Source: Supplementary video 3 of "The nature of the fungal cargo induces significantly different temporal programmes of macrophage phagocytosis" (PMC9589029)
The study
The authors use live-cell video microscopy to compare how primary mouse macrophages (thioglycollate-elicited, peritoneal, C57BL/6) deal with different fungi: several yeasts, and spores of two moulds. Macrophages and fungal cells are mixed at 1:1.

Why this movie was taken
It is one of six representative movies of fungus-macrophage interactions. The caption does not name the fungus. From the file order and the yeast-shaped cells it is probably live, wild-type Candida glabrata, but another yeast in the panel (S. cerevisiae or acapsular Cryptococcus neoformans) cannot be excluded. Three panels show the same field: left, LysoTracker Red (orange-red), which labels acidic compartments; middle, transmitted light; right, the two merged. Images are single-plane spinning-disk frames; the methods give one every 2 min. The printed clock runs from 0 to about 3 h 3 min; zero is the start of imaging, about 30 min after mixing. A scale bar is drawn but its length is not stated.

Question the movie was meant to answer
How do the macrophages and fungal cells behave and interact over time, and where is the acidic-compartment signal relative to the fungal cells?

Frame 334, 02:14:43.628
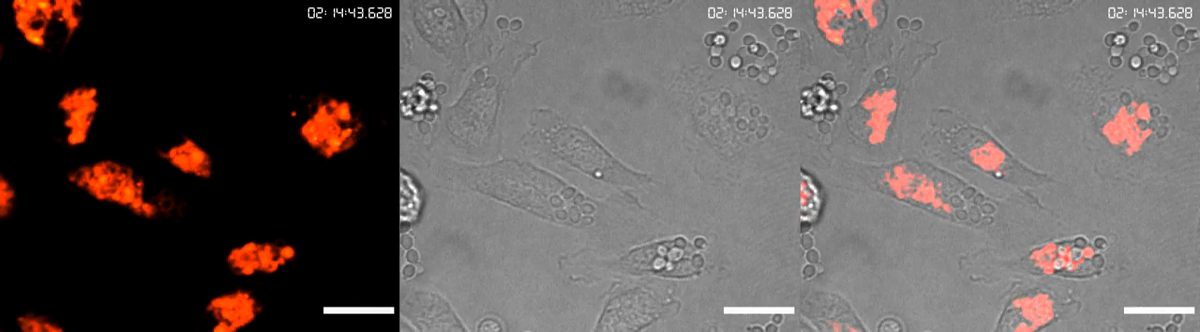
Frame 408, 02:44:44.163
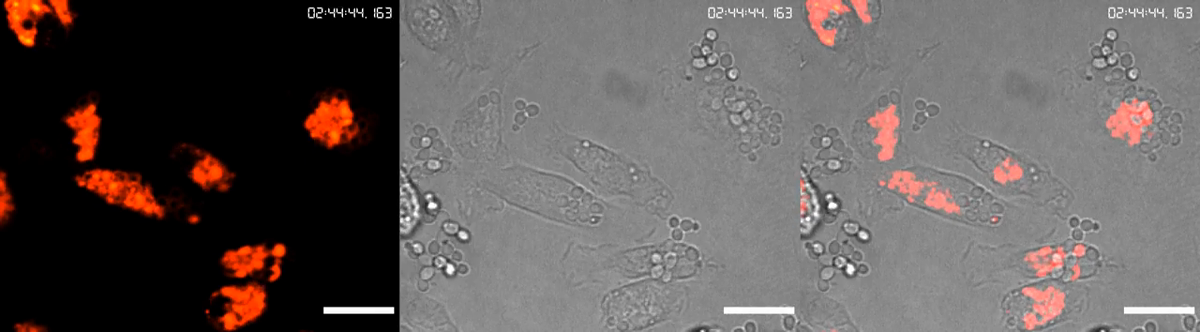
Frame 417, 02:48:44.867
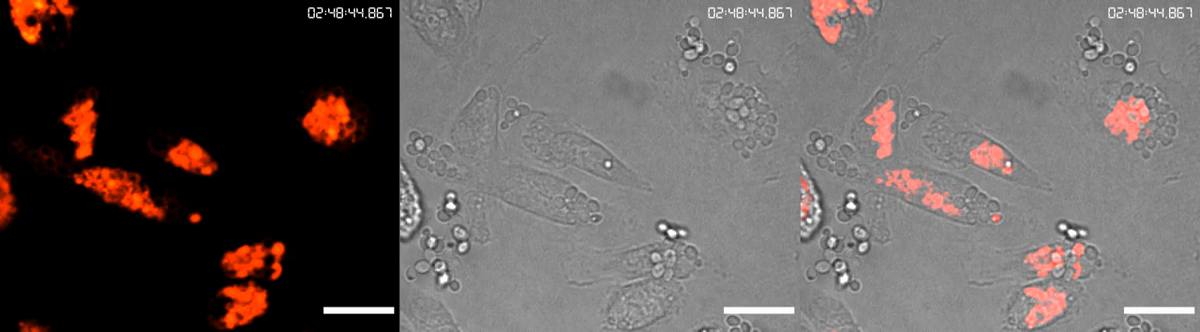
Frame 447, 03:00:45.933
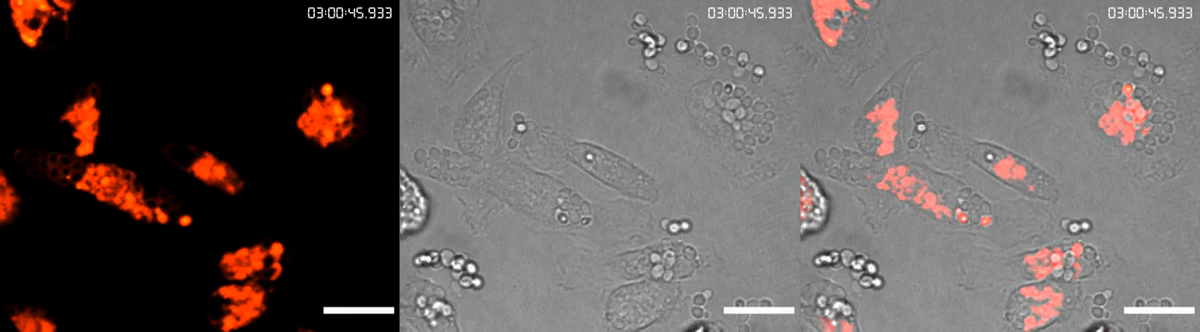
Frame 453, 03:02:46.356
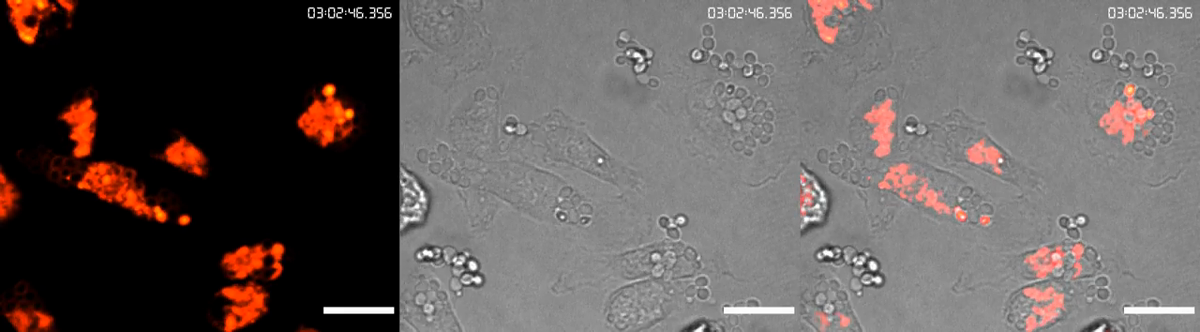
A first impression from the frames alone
Captured yeasts become strongly LysoTracker-positive one at a time while adjacent yeasts stay dim. Seen: one yeast-sized body fills from about 2:40, a second beside it by 3:00, and another in the right macrophage around 2:58. Three of these coincide with a yeast that turns dark-rimmed with a bright speck. A second bright body in the right macrophage at 3:02 has no clear altered yeast. The signal fills the body instead of outlining it. Neighbours that share the cell, and often the same capture event, stay dim. Known: LysoTracker is a weak base that reports acid but not its location relative to the yeast wall. Inference: a single-yeast switch, such as loss of fungal integrity admitting dye, or abrupt maturation of one phagosome, fits better than a gradual change across the whole cell. Whether yeast damage precedes or follows acidification is the open point.

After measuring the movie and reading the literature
Swallowed yeasts fill singly with acid-tracking dye
In one movie, three swallowed yeasts, one after another, filled with an acid-tracking dye and changed optically within a few minutes while most visible neighbours stayed dark, which probably means that each had died and become leaky, although no death marker was used.

No test in this movie can show that a yeast died: there is no viability marker and only one focal plane. What can be shown is a switch. Four yeast-sized bodies become bright late in the movie. Three of the four sit on a yeast that turns dark-rimmed with a bright speck; the fourth (D) shows no altered yeast and may be a macrophage compartment. In the left packet, about 2 of 7 visible yeasts fill, the first at 2:36-2:44 and the second by 3:00. Three tracked neighbours stay dim and optically unchanged.

The dye is inside the outline rather than around it: brightness peaks at the centre in all three altered yeasts. One larger yeast in mmc1 gives the clearest sequence, with a resolved ring round a dark core, then a filled body and an optical change, while neighbours stay dark. Compartments also fill in mmc2. I did not see filling in sampled frames of mmc4-6.

The best explanation is loss of integrity of single fungal cells, which lets in acid and dye. It is inferred, largely by analogy. A later paper from the same laboratory reports that C. albicans filled with this dye also change refractive index, stop growing and lose GFP, and uses filling as a proxy for death (PMC11482207).

Several results weigh against a simple version. D has no optical change. The first yeast (A) had almost no dye ring of its own before it filled, although rings were visible elsewhere in its packet, so abrupt maturation of its phagosome is less firmly excluded than in mmc1. Dim central dye also appears before the main optical step in all three, by about 4-8 min in A, 6-8 in B and 2-4 in C. A already showed slight optical change, and B and C lie beside lysosomes, so this lag is a lead and not a result. It differs from the concomitant change reported for C. albicans.

The 2022 source paper scores halos only and measures killing in bulk. I found no description of filling in its text, and no clear case in Figs 3, 4, 6, 7, 8, 9 or 10. The finding is thus a small new case of a known event, in three yeasts of one movie. The species is probably C. glabrata, since that fungus is the one that commonly exceeds ten per macrophage, but it is not named. A fungal reporter with z-stacks every 15-30 s would settle both cause and order.

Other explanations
1. Abrupt maturation of one phagosome, dye in the phagosome space (0.09). For: one yeast at a time; A showed almost no earlier ring. Against: filling is centre-peaked, and the yeast's own optics change; mmc1 was already ringed.
2. Lysosomes above or below yeasts (0.05 for A-C; about 0.4 for D). For: single plane; D; B and C adjoin lysosomes. Against: A is isolated and stays on one yeast for over 30 min.
3. Dye accumulating in a living, acidified yeast or its vacuole (0.05). Not excluded without a viability dye. Against: whole-body filling with lasting optical change.
4. Focus, scaling or bleaching (0.01). Against: neighbours do not change; the lysosome plateau drifts down, 309 to 283.

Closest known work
Nearest opened: PMC11482207 (same group, 2024). Internalised C. albicans become permeable to LysoTracker Red, with growth arrest, refractive change and GFP loss, described as always concomitant; used as a proxy for fungal death. Same: event, dye, macrophages, optical sign. Differs: C. albicans filaments, not clumps of budding yeast. Left as new: 3 single-yeast cases in a probable C. glabrata movie (plus 1 in mmc1), and a possible lag between dye entry and optical collapse.
PMC4006850 (abstract only): phagosomes of live C. glabrata poorly acidified, heat-killed ones acidified; no single-yeast switch in the abstract.
PMC8053999, PMC3809565, PMC4238376 (opened by keyword): no passage on dye filling of fungi found.
PMC3305454 (abstract only).

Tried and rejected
Movie-wide count of bright bodies: 4 at 382 rising to 10 at 442 here, but it also counts ordinary lysosomes in all movies, and early values reach 7; it does not test the claim. Tracks of C and D before about 387 jumped to other objects and were dropped. The lower macrophage's bright body was rejected as a case. One view was miscropped and blank. My first account called B's early rise probable spill from lysosomes; the profile at 432 is highest at the centre (154 falling to 65), so simple spill from the side is unlikely, though an organelle in another plane is not excluded. My first account also used the earlier rings as strong evidence for A; A's own ring was nearly absent, so that is narrowed.

